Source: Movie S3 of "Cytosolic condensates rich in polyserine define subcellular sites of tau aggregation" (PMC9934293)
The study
The authors use cultured human cells to ask how tau aggregates form and grow, and how they relate to RNA-binding proteins of nuclear speckles such as SRRM2 and PNN. Tau seeds (clarified brain extract from Tg2541 P301S tau transgenic mice) are lipofected into the cells, which are then filmed live.

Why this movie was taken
It is one of a set of live recordings following tau and SRRM2 in the same cells after seeding. The cells are HEK293 tau biosensor cells, expressing CFP- and YFP-tagged tau K18 fragment (P301S). Green is tau-YFP; red is endogenous full-length SRRM2 tagged with Halo and labelled with a JF646 dye; blue is Hoechst (DNA). It is a single merged field with no printed clock or scale bar. The paper states imaging every 10 min for 48 h for this type of experiment; the file has 251 frames, so the exact span shown is unsure.

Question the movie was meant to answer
After seeding, where and when does tau signal change in the cells, and how is SRRM2 distributed relative to it over time?

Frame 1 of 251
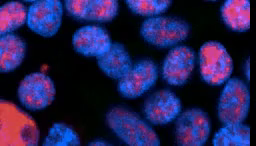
These HEK293 cells make the microtubule-binding repeat fragment of tau (K18), with the aggregation-promoting P301S mutation, fused to YFP or CFP. Soluble tau fragment normally stays dispersed. A fibrillar seed that reaches the cytosol can template its misfolding, so thinly spread fluorescence condenses into bright inclusions. SRRM2 is a large, mostly disordered RNA-binding protein that, in other work, acts with SON to scaffold nuclear speckles, the condensates between chromatin domains that store and supply splicing factors. The experiment asks where tau condenses after seed lipofection, and whether SRRM2 stays in speckles or joins tau elsewhere.

At this point the tau pool looks unaggregated: tau-YFP is barely above background around the nuclei and no inclusion stands out, though soluble tau may simply be too dilute to show at this display setting. SRRM2 is where a healthy interphase cell keeps it, in irregular patches within Hoechst-stained nuclei, over a weaker nucleoplasmic pool. Its level varies between cells, and one nucleus holds an unusually large SRRM2-rich patch. Two exceptions need caution: a small SRRM2-channel spot just outside one nucleus, and an intensely labelled body at the field's edge with little Hoechst, possibly a dying cell that retained dye. Neither carries obvious tau, so neither is evidence of tau-driven relocation.

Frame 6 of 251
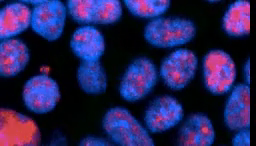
Roughly 50 min on, if frames are 10 min apart, seeding has produced no detectable tau inclusion. Tau-YFP remains near background, in keeping with the lag expected while seeds escape lipid carriers and template enough tau to see.

SRRM2 is still nuclear and patchy, so speckles persist while the nuclei shift and turn. In the central touching pair, the lower nucleus swings away from its other neighbour, probably as its cell crawls or is pushed; its dimming and recovery fit movement through the focal plane. The upper nucleus gathers SRRM2 into a brighter patch on one side, perhaps by speckle fusion, though rotation could also bring a patch into view. The large SRRM2-rich patch in another nucleus stays stable.

The extranuclear spot persists and now looks granular, but without clear tau. The intense edge body rearranges internally and shows more Hoechst at times than I first noted; a dying cell remains a guess.

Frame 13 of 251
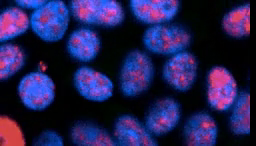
Around two hours into the recording, if frames are 10 min apart, the cells still show no tau inclusion. Tau-YFP stays near background between and within the nuclei, so templating has not yet built a detectable aggregate, and SRRM2 remains in speckles.

The touching central nuclei part. The lower one fades, then reappears sharply with several distinct SRRM2 patches and becomes more oval. Its cell probably slid out from under or over its neighbour, so the new patches more likely reflect a change of focal plane than speckle assembly. The upper nucleus now shows several patches rather than one dominant one, which weakens my earlier suggestion of fusion.

The extranuclear SRRM2 granules change shape but keep pace with the adjacent nucleus, so they probably belong to that cell or adhere to it. In other work SRRM2 also forms cytoplasmic assemblies, either as leftovers of mitosis or, independently of division, as cytoplasmic speckles [PMC12934672]; either could persist like this beside an interphase nucleus, and trapped dye remains possible. They carry no detectable tau, so they are not a product of visible tau aggregation.

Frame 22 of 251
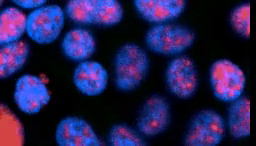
Seeded tau is still in its lag phase about 3.5 h into the recording, if frames are 10 min apart. Tau-YFP stays near background in nuclei and cytoplasm, with no inclusion, so the SRRM2 changes here are ordinary nuclear behaviour rather than a response to visible aggregates.

The recently separated central nucleus first swings its long axis round, then becomes round, while its SRRM2 patches line up and finally cluster near the middle. With neighbour contact lost, the cell probably reshapes and turns its nucleus; speckles could also be drifting together, but one optical view cannot separate these. Hoechst shows no chromosome condensation, so rounding is not evidence of mitotic entry. In the SRRM2-rich nucleus, the large patch persists as the nucleus broadens beside a Hoechst-poor region, probably a nucleolus.

The extranuclear granules now abut their nucleus, which has become irregular, with more SRRM2-channel signal along its rim. Their continued co-movement strengthens the case that they belong to that cell, but they still lack tau.

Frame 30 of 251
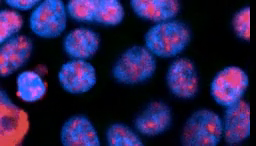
One cell appears stressed, while seeded tau remains in its lag phase nearly 5 h in, if frames are 10 min apart. The nucleus bordered by extranuclear granules shrinks abruptly early in this interval. Its Hoechst brightens and its SRRM2 gathers into compact patches, then it rounds but stays small. Chromatin compaction in an early dying cell could do this, as could a cell losing adhesion so that its nucleus stands taller. No chromosome plate forms and SRRM2 stays in patches, arguing against mitosis. Granules now flank several sides of this nucleus, still without visible tau, so nothing ties its condition to aggregation.

The intense edge body shifts inward and reveals a label-poor cavity, more consistent with a dye-loaded, vacuolated dying cell than with speckles.

Elsewhere SRRM2 stays in nuclear speckles. The large patch changes side as its nucleus probably rotates, and the central cluster of the recently separated nucleus spreads into a looser streak, so that clustering was not lasting fusion.

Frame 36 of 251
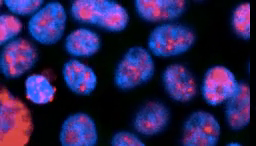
Nearly 6 h in, if frames are 10 min apart, no cell has formed a distinct tau inclusion, so SRRM2 is still behaving as it does before visible aggregation.

The compact nucleus stays small and Hoechst-bright. It dents briefly and refills without fragmenting or forming a chromosome plate, while its SRRM2 remains in discrete patches. Its chromatin therefore seems stably compacted, not progressing through mitosis or late apoptosis. The SRRM2 granules at its edge, and the intense edge body, carry no tau-YFP above background, so extranuclear SRRM2 signal exists here without aggregated tau.

The nucleus beside it draws away from its upper neighbour and elongates, and its SRRM2 streak resolves into separate patches, probably through turning plus some speckle rearrangement.

As the edge body advances, Hoechst appears where I described a label-poor cavity, so that may be a nucleus within a dye-filled, possibly dying cell.

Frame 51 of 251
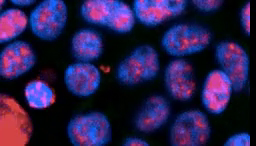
A new extranuclear SRRM2 body appears at about 6.5 h, if frames are 10 min apart, beside the nucleus neighbouring the compact one. It starts faint and blurred, sharpens within a few frames, stretches along the nuclear edge, then becomes granular and separates as that nucleus moves back against its upper neighbour. The nucleus shows no rupture or budding and no division precedes it, so the body may simply have moved into focus. It has no tau-YFP above background at any point here, so this SRRM2 is not on a visible tau aggregate. A cytoplasmic speckle is the likeliest identity, since in other work SRRM2 forms such assemblies independently of mitosis and tau preferentially aggregates with them [PMC12934672]; trapped dye or a lysosome is not excluded.

Elsewhere tau-YFP remains a near-background haze. The rounded nucleus also loses speckle contrast, probably as it turns or shifts focus; nothing links this to the new body.

Cell crowding and crawling explain most other changes: one nucleus slides past the SRRM2-rich nucleus, whose large patch persists, and a lower nucleus bends, then rounds up. The compact nucleus stays condensed without fragmenting.

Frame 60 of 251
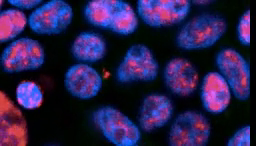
The first sign of tau build-up appears beside the extranuclear SRRM2 body, between about 8.5 and 10 h in if frames are 10 min apart. Tau-YFP at its edge climbs from background to about three times its starting level, while the SRRM2 body itself keeps its size, and SRRM2 granules at the compact nucleus stay tau-free over the same time. The signal is still far too weak to call an inclusion, but a rise in one place fits early templating next to a pre-existing SRRM2 assembly, probably a cytoplasmic speckle. Elsewhere tau remains a faint haze.

The clearest movement is below it. The lower nucleus seems to notch and take a kidney shape, then becomes a smooth oblique ellipse. Two lobes with different texture and SRRM2 patches show at the notch, so a second nucleus sliding over the first explains this at least as well as bending of one nucleus. The central nucleus becomes triangular around a persistent label-poor region, probably a nucleolus.

The compact nucleus drifts outward with its discrete SRRM2 patches intact, while its bordering granules thin to a patchy rim. It does not fragment, so arrested compaction still fits. The edge body withdraws and becomes more mottled, consistent with a vacuolated, possibly dying cell.

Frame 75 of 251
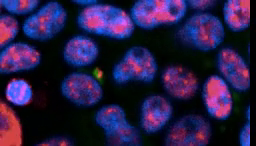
Tau-YFP now builds into the first credible inclusion beside the extranuclear SRRM2 body; it is distinct by about 11 h and conspicuous by 12 h, if frames are 10 min apart. Its peak signal rises roughly threefold across this interval as the spot settles against the lower of two neighbouring nuclei. Such local growth fits a seed recruiting soluble tau in the cytoplasm. The SRRM2 body was there some 4 to 5 h before the distinct inclusion and does not enlarge as tau gathers, so the order is SRRM2 assembly first, tau second, as expected if tau nucleates on a cytoplasmic speckle. At first tau lies beside the SRRM2 and only partly overlaps it, so the two materials are in contact rather than evenly mixed. Why tau starts here is not shown by one example.

The adjacent nuclei keep their SRRM2 patches, so no visible speckle loss accompanies this growth. Faint YFP patches near the right-hand cells are too weak to call inclusions.

The lower nucleus bends and narrows into an hourglass, probably through crawling or overlap with another nucleus, since no chromosomes condense. The compact nucleus remains condensed and unfragmented, with SRRM2-channel granules at its rim.

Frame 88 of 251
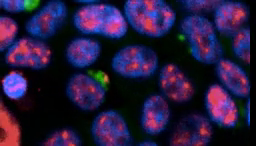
Tau aggregation is now spreading to several cells, about 14.5 h in if frames are 10 min apart. The first inclusion enlarges steadily along the side of its nucleus, its area more than tripling in about 2 h, and becomes lobed, as expected if aggregate ends keep capturing soluble tau fragment. Its SRRM2 spot stays at the outer edge without growing in step, so most of the new tau lacks detectable SRRM2. That suits a cytoplasmic speckle acting as the starting site and then being outgrown, though dye-laden material is not formally excluded.

Small tau foci emerge beside an upper-right nucleus and sharpen over several frames. A larger inclusion appears beside a nucleus at the upper-left edge, though it may have grown out of view and moved in. Neither shows obvious SRRM2, and nearby nuclei keep their speckles.

The nucleus above the compact one gathers SRRM2 into coarser patches around label-poor regions, probably nucleoli. No visible tau lies nearby, so speckle rearrangement or rotation is likelier than an aggregation response.

The hourglass resolves into two separating nuclei, so it was overlap rather than one nucleus being constricted.

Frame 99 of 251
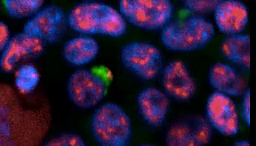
The intense edge body, probably a dying cell, swells abruptly at about 16 h, if frames are 10 min apart. After bulging slightly it balloons inward within a single frame, so in 10 min or less, as its SRRM2-channel signal becomes dimmer and more even. Expansion with dilution fits osmotic swelling after loss of membrane control, as in secondary necrosis, though a spread into the focal plane could contribute. The compact nucleus is displaced toward its upper neighbour, which curves around it, so that bending is probably mechanical. In the same frame the compact nucleus loses its SRRM2 band, most simply because the push turned it.

None of these cells carries visible tau, so this death is not tied to aggregation. The first inclusion fills in as a denser cap fitted to its nucleus, with a thin tail along the envelope. Its SRRM2 spot stays on the outer edge, and nuclear speckles persist. The upper-right foci blur, vanish and return as a diffuse patch while their nucleus turns, so they probably moved through focus rather than dissolved.

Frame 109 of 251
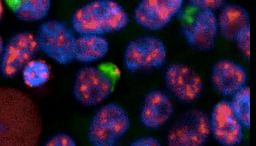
Tau is maturing in several cells, about 18 h in if frames are 10 min apart. The first inclusion keeps its tapered shape against the nucleus but is still growing: its area and its total tau signal each rise by about a fifth over this interval, so soluble tau is still being captured. Its SRRM2 spot still sits on the outer edge without growing. The upper-right focus strengthens into a lobed inclusion. Its nucleus dents beside it, then swings upright, so the aggregate may be pressing on the envelope, though crawling could also do this. That nucleus's SRRM2 patches fade without SRRM2 appearing in the tau; turning or defocus is as likely as speckle loss. The upper-left inclusion brightens partly as its cell moves into view.

The swollen body loses its internal Hoechst texture and retreats, as expected of a dead cell with diluted contents. The bent nucleus beside it straightens, supporting mechanical deformation. The compact nucleus again shows discrete SRRM2 patches, so its earlier loss was probably turning or focus rather than dispersal.

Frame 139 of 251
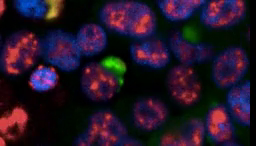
The upper-left tau-bearing cell collapses, in the sharpest redistribution so far, at nearly 23 h if frames are 10 min apart. Its inclusion first grows into a dense crescent against the nucleus with no detectable SRRM2. Then, between one frame and the next, the nucleus loses its SRRM2 patches down to background and the crescent gains strong SRRM2 signal overlapping tau; Hoechst about doubles within 20 min. So fast and paired a loss and gain suggests that SRRM2 escaped the nucleus and was captured by aggregated tau. No chromosome plate forms, so sudden failure of the envelope in a dying cell fits better than mitosis, although no envelope marker shows this and the field edge hides part of the cell.

The first inclusion behaves differently: its cap becomes rounder and keeps growing, now more slowly, its tail breaks into knots and its SRRM2 spot fades from view, while its nucleus keeps speckles. Tau growth alone therefore need not empty speckles. A lower-right cell meanwhile brightens with diffuse tau but forms no focus. The upper-right inclusion returns as a smooth, blurred mass, probably through focus.

The swollen dead body develops dense SRRM2-channel clumps, then its dilute part vanishes, as expected if it ruptured or deflated. The compact nucleus stays intact.

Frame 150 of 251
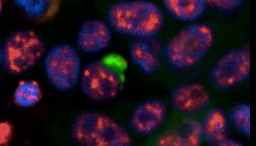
SRRM2 has not returned to the upper-left tau-bearing nucleus, about 25 h in if frames are 10 min apart. Almost two hours after losing its patches, that nucleus is still Hoechst-bright and SRRM2-poor. A cell leaving mitosis would normally have re-imported speckle proteins by now, so a failing envelope or cell death looks likelier than division, as does lasting capture by the aggregate. The crescent dims early, tau more than SRRM2, and stays dim. Focus or the cell's drift out of view could contribute, so tau loss is not established.

The first inclusion stays a dense cap with a knotted tail, and its nucleus keeps bright speckles, so a large stable aggregate can still coexist with nuclear SRRM2. The upper-right inclusion fades together with its own nucleus as a neighbour slides over their position, which points to displacement out of focus rather than dissolution.

The compact nucleus drifts away from its neighbours without fragmenting and keeps its internal SRRM2 patches and rim granules.

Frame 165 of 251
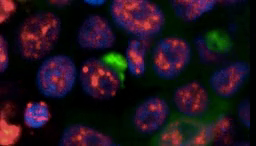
The upper-right tau inclusion survived its disappearance. It returns faintly at about 25.5 h, if frames are 10 min apart, then becomes a lobed mass with a weaker centre beside a dim nucleus. Aggregate and nucleus re-emerge together, which supports displacement through focus rather than dissolution. The tau shows no obvious SRRM2, but this nucleus is too poorly focused to judge speckle loss.

The first inclusion holds its cap and knotted tail, so net growth has largely stopped. Its nucleus barely turns and keeps bright SRRM2 speckles that now look rounder. In other work speckles round up when transcription falls, so this cell may be stressed, though that is a guess. A lower-right cell shows stronger diffuse tau without a focus, meaning abundant soluble tau has not yet aggregated visibly.

The upper-left tau-bearing cell leaves the field, so its SRRM2 loss cannot be followed. The compact nucleus rocks, then regains nearly the same SRRM2 streak and rim granules, suggesting an inert, probably dead cell.

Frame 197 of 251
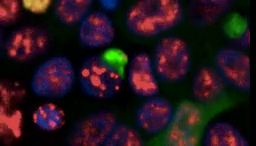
The cell with the first inclusion is consolidating its nuclear SRRM2, at nearly 33 h if frames are 10 min apart. Its speckles become larger and smoother while SRRM2 in the nucleoplasm between them falls by about a third or more, as expected if dispersed SRRM2 joins fewer, larger condensates. In other work blocked transcription or splicing enlarges and rounds speckles [PMC9221825]; here that, stress or a direct action of tau would all be guesses. The tau cap resumes slow growth, gaining about 15% in area, and a small SRRM2 spot shows again on its outer edge.

A round body carrying both tau and SRRM2 enters at the upper-left edge. It is probably the departed SRRM2-capturing inclusion, now rounded, which would make the capture long-lasting, but its identity is not certain. Near it a Hoechst-bright nucleus without SRRM2 or visible tau sits at the upper edge, so a nucleus can also look SRRM2-free where no aggregate is seen. The upper-right inclusion dims, then returns rounder without obvious SRRM2, so aggregates still differ in SRRM2 content.

The lower-right cell spreads with abundant diffuse tau but no focus, so high expression alone has not triggered visible aggregation. Beside the first inclusion, a tau-free nucleus widens early around a large SRRM2 patch, probably by turning or entering focus. The compact nucleus enlarges slightly and its streak gives way to round granules, so "inert" was too strong.

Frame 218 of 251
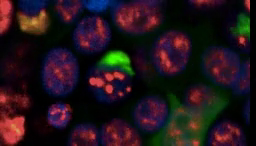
The upper-left tau-bearing cell now gives the best evidence that SRRM2 capture lasts, about 36 h in if frames are 10 min apart. As it moves back into view, its inclusion, rich in both tau and SRRM2, proves to be a cup fitted against a Hoechst-stained nucleus with almost no SRRM2. That pairing makes it very likely the cell that left, with SRRM2 held in the aggregate instead of returning to speckles.

Smooth SRRM2 spheres now occur in two inclusion-bearing cells. In the first inclusion's cell the large patches finish rounding early on and then stay so, as expected of relaxing, liquid-like speckles under reduced transcription or stress. From about 34 h the nucleus beside the upper-right inclusion moves in and also shows a few bright spheres in dark nucleoplasm. The first tau cap spreads along the envelope, and the SRRM2 spot on its outer edge fades from view.

The SRRM2-rich neighbour narrows, then abruptly leaves only a faint smear, so its cell probably detached or left the focal plane. The compact nucleus shrinks again. The lower-right cell's tau remains diffuse. A YFP-bright streak shows inside the SRRM2-dense clump of the dead cell; autofluorescence is as likely as trapped tau.

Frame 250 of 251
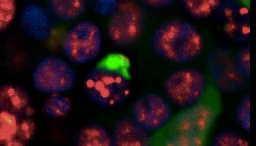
The upper-right tau-bearing cell keeps the smooth SRRM2 spheres it first showed about 7 h ago, now at 41.5 h if frames are 10 min apart. As it moves inward its inclusion stands clearly against the nucleus, then largely leaves the field, while the spheres stay bright in dark nucleoplasm and free of detectable tau. Tau-poor neighbours keep irregular patches, so rounding seems linked to inclusion-bearing cells, perhaps through reduced transcription or stress, though two cells cannot prove cause.

In the first inclusion's cell, SRRM2 spheres touch, part and join into larger lobed bodies, consistent with slow, incomplete coalescence. The tau cap gains only slightly, and SRRM2-channel flecks reappear on its outer edge, so their earlier fading was not permanent loss.

The upper-left nucleus comes fully into view still nearly SRRM2-free. Its inclusion loses tau and SRRM2 signal together and blurs early on, suggesting defocus more than release, since no speckles re-form. The lower-right cell reshapes but keeps diffuse tau and speckles, without a focus.

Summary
Lipofected tau seeds template the soluble K18 fragment into cytoplasmic inclusions, while SRRM2 normally stays in nuclear speckles. Times assume 10 min per frame. An extranuclear SRRM2 body, most likely a cytoplasmic speckle, came into view at about 6 to 6.5 h without detectable tau. Tau began to rise beside it between 8.5 and 10 h and formed a distinct inclusion by about 11 h. That inclusion grew fast to about 18 h, then roughly three times more slowly, as a cap moulded to its nucleus, nearly doubling in area by the end. Inclusions also appeared in upper-right and upper-left cells by 14.5 h. At nearly 23 h the upper-left nucleus lost its SRRM2 within one frame while its inclusion gained it; the nucleus stayed SRRM2-poor, and the inclusion very probably kept its SRRM2. The first inclusion's cell kept nuclear SRRM2, but its speckles rounded from about 26 h and were large, smooth and merging by 33 h. From about 34 h the upper-right cell also showed smooth spheres. Most cells without inclusions kept irregular patches, and one whose diffuse tau rose strongly between 18 and 30 h formed no visible aggregate.

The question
The movie answers it well for one inclusion. Tau is near background in frames 1 and 30 and still absent from the SRRM2 body in frame 51; it rises at that body from frames 55 to 60, is distinct by frame 67 and clear by frame 75, so SRRM2 precedes tau at this site. Frames 150 and 250 show the dense, persistent cap. No clear intranuclear inclusion appears. SRRM2 remains mainly nuclear, including beside the first inclusion, which has only a small SRRM2 spot at its edge, outgrown by tau and intermittently out of view. The upper-left cell differs: frame 137 has a normal SRRM2 nucleus beside SRRM2-free tau, frame 138 an SRRM2-poor nucleus beside an inclusion carrying both, and frame 218 supports persistence. SRRM2 mislocalization thus takes two forms, an assembly present before tau and a late collapse. Other SRRM2 granules never gained tau, two inclusions showed no SRRM2 at their start, and one optical view with few inclusions prevents proof of cause.

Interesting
1. The first tau inclusion grew on or beside an SRRM2 body visible for about 2.5 h before tau rose there and 4 to 5 h before a distinct inclusion. In related cells tau preferentially grows with cytoplasmic SRRM2 assemblies [PMC12934672], so a cytoplasmic speckle as nucleation site is the likeliest reading. I am confident of the order, fairly confident of the identity. Test with SRRM2 antibody, lysosome marker, dye-only controls, and SRRM2 depletion.

2. SRRM2 transfer in the upper-left cell took 10 min or less, came after tau accumulation, and Hoechst about doubled with no chromosome plate. A companion movie of cell collapse shows the same one-frame switch. Envelope failure in a dying cell fits best; I am confident of the transfer, less so of its route. Test with lamin and nuclear-import reporters and a viability dye.

3. SRRM2 forms smooth, merging spheres in two inclusion-bearing cells. Blocked transcription or splicing enlarges and rounds speckles in other work [PMC9221825]. I am confident of the shape change but not of the cause, since speckles also coarsen in some cells without inclusions, and in a companion movie one inclusion-bearing nucleus shows small round speckles while another keeps irregular patches. Test with nascent-RNA labelling, SRRM2 photobleaching recovery, and unseeded cells imaged identically.

